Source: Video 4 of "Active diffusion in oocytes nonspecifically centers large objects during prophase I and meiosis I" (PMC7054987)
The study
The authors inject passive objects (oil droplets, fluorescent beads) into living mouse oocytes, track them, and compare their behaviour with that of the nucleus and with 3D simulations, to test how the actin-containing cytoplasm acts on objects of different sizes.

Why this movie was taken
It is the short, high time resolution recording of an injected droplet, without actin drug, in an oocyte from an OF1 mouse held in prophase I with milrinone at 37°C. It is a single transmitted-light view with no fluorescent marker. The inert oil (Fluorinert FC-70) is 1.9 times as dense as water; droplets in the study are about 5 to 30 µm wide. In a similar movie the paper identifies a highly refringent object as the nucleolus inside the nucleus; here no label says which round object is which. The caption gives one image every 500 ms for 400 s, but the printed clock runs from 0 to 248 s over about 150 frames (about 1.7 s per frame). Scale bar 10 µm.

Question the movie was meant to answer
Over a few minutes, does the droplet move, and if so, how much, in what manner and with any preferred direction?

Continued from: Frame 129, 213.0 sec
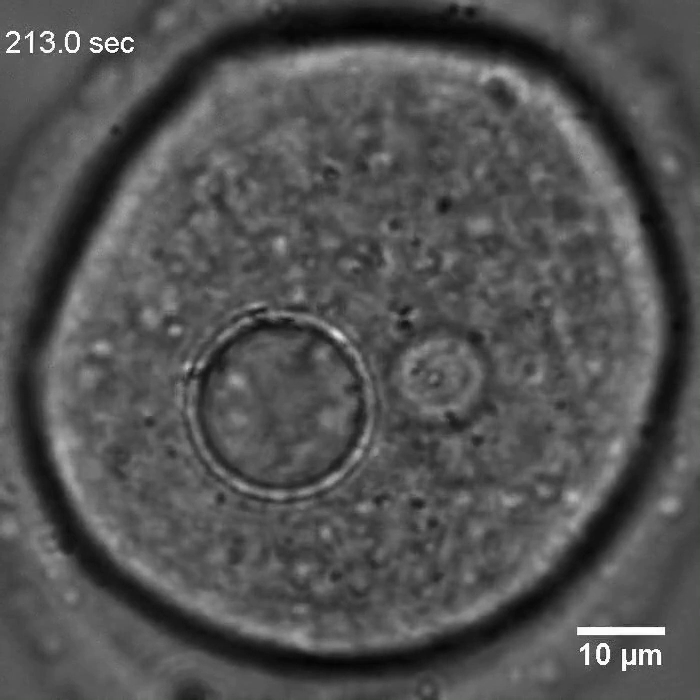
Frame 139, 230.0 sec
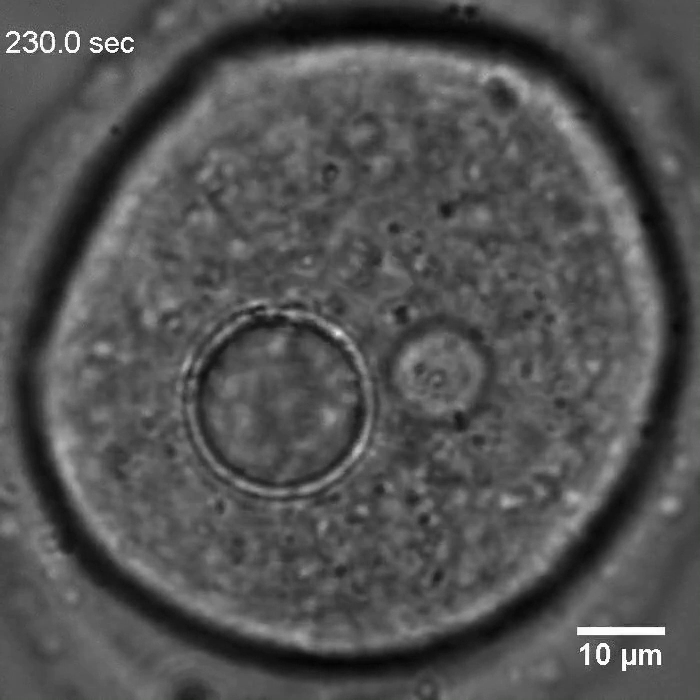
The cytoplasm lets the droplet slip back about 0.2 µm over 17 s, undoing part of the sideways step, against a steady cortex. Neither the earlier inward motion nor the sideways step continues, so the motion again looks poorly persistent, and the round, sharp rim gives no sign of sinking.

Organelle traffic carries on around it. The two dark granules above the smaller body merge into one compact spot by about 218 s, and granules along its far edge gather into a cluster displaced about 1 µm away from the droplet, yet another just beyond hardly moves. An irregular pale patch emerges above the droplet and smaller body from about 225 s, while a bright vesicle there fades. The mottling over the droplet also changes, as expected if it comes from cytoplasm above or below inert oil.

The smaller body's outline and dark surround sharpen, probably by a slight axial shift, while its small ring and granule stay nearly put. They could be attached or merely slow neighbours, so its identity remains open.

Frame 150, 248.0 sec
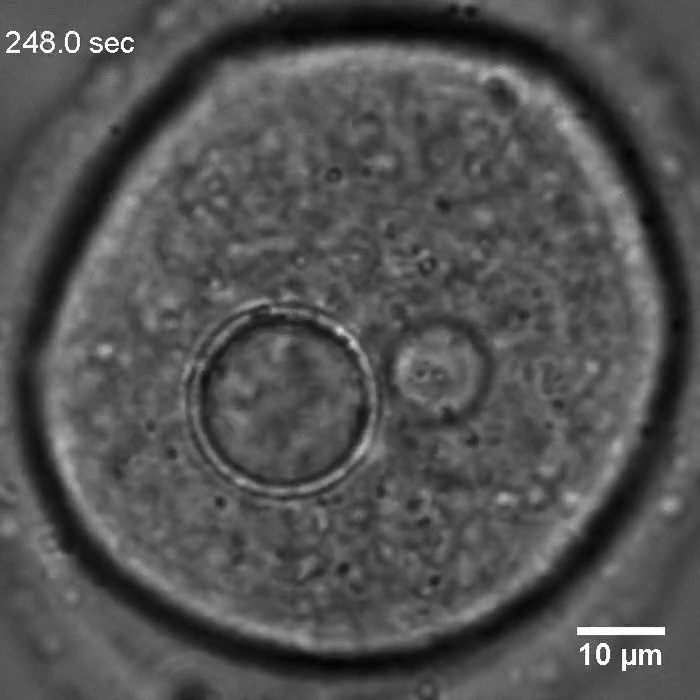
The cytoplasm lets the droplet creep inward again, about 0.4 µm toward the smaller body and oocyte centre over 18 s. Nearly all of this comes after about 240 s, against a steady cortex. The smaller body shifts about 0.3 µm, partly toward the droplet, so the gap closes from both sides and shared flow is unlikely. The droplet stays round with a sharp rim and gives no sign of sinking.

Organelles move farther. A dark granule at the smaller body's far edge slides about 1.4 µm along and onto that body, in steps from about 235 s. The compact spot above the body fades by 248 s, while a ring-like cluster farther off comes into focus from about 241 s. Two granules beyond it barely shift.

Over four minutes, then, the droplet ended about 1.5 µm from where it began, in small steps that stalled, turned and resumed, yet its distance from the oocyte centre is almost unchanged at a little over 10 µm. The later inward steps would fit a weak centring bias on top of active diffusion, but one short track cannot separate that from chance. Without an actin-inhibited comparison, the driver also remains inferred.

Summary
In a prophase I oocyte, the cytoplasm constantly rearranges its organelles but moves a probable oil droplet, about 22 µm across its refracting rim, only slowly. Earlier work attributes this agitation to actin-positive vesicles driven by myosin Vb (PMC4725770); this movie labels neither.

The droplet crept about 0.7 µm outward by 53 s, then about 0.7 µm sideways between 68 and 110 s. It rested until about 153 s, then moved inward in two main steps (161–183 s and 240–248 s), separated by another half-micrometre sideways step at 201–213 s. It ended about 1.5 µm from where it began. Meanwhile the fine texture of the cytoplasm lost about half its similarity to itself in 33 s, and many organelles moved about 1 µm while some neighbours hardly moved. The cell's outline drifted only about 0.3 µm, which these figures allow for, and the droplet stayed round with a constant radius, so neither stage drift nor whole-cell deformation explains its motion.

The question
The movie answers partly. The droplet does move, slowly and irregularly, with pauses and turns. Its mean squared displacement is about 0.05 µm² over 10 s and 0.25 µm² over 40 s, close to diffusive growth.

Direction is unresolved. Distance from the oocyte centre was about 10.4 µm at 0 s, 11.3 µm near 105 s and 10.3 µm at 248 s, so the inward motion of about 1 µm only recovers the earlier outward excursion. A random walk with the same steps would end with such a recovery about one time in seven. In the study's slow movie a droplet goes from roughly 30 to 6 µm off centre in under five hours. A bias of that size would give only about 0.3 µm here, less than the wander.

The movie itself cannot identify the driver. In the companion cytochalasin D movie, the droplet shifts less than 0.1 µm relative to the cell in 298 s and the texture stays 95% similar after 33 s. That points to actin, although it is one oocyte against one.

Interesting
1. The droplet and smaller body approach each other: the gap between their edges widens slightly, to about 6 µm by 68 s, then shrinks to about 3.5 µm, and the body itself moves about 1.5 µm by 248 s. Fewer pushes between them, or chance, could explain it. I am confident of the narrowing, but not of an interaction, because the body's contrast also changes, so focus may contribute. Three-dimensional tracking of labelled nuclei and droplet pairs at different spacings would test it.

2. The dense droplet shows no evident sinking. If free to fall, it should drop tens of micrometres in four minutes through a fluid 1,000 times as viscous as water. The cytoplasm may be much stiffer, or the droplet may already rest low in the cell. Confidence is low; side-view imaging with density-matched oil would help.

3. Organelles at the droplet's surface do not share one motion. A dark granule just outside the rim, followable throughout, moves about 1.6 µm away from the smaller body between 116.5 and 248 s while the droplet moves toward that body. Another, at the trailing rim, keeps pace with the droplet from 168 to 201 s. The first could reflect local backflow or independent transport, the second attachment. Confidence in the motions is good, in the causes low. Dense fluorescent beads would map the surrounding flow, with and without actin inhibition.

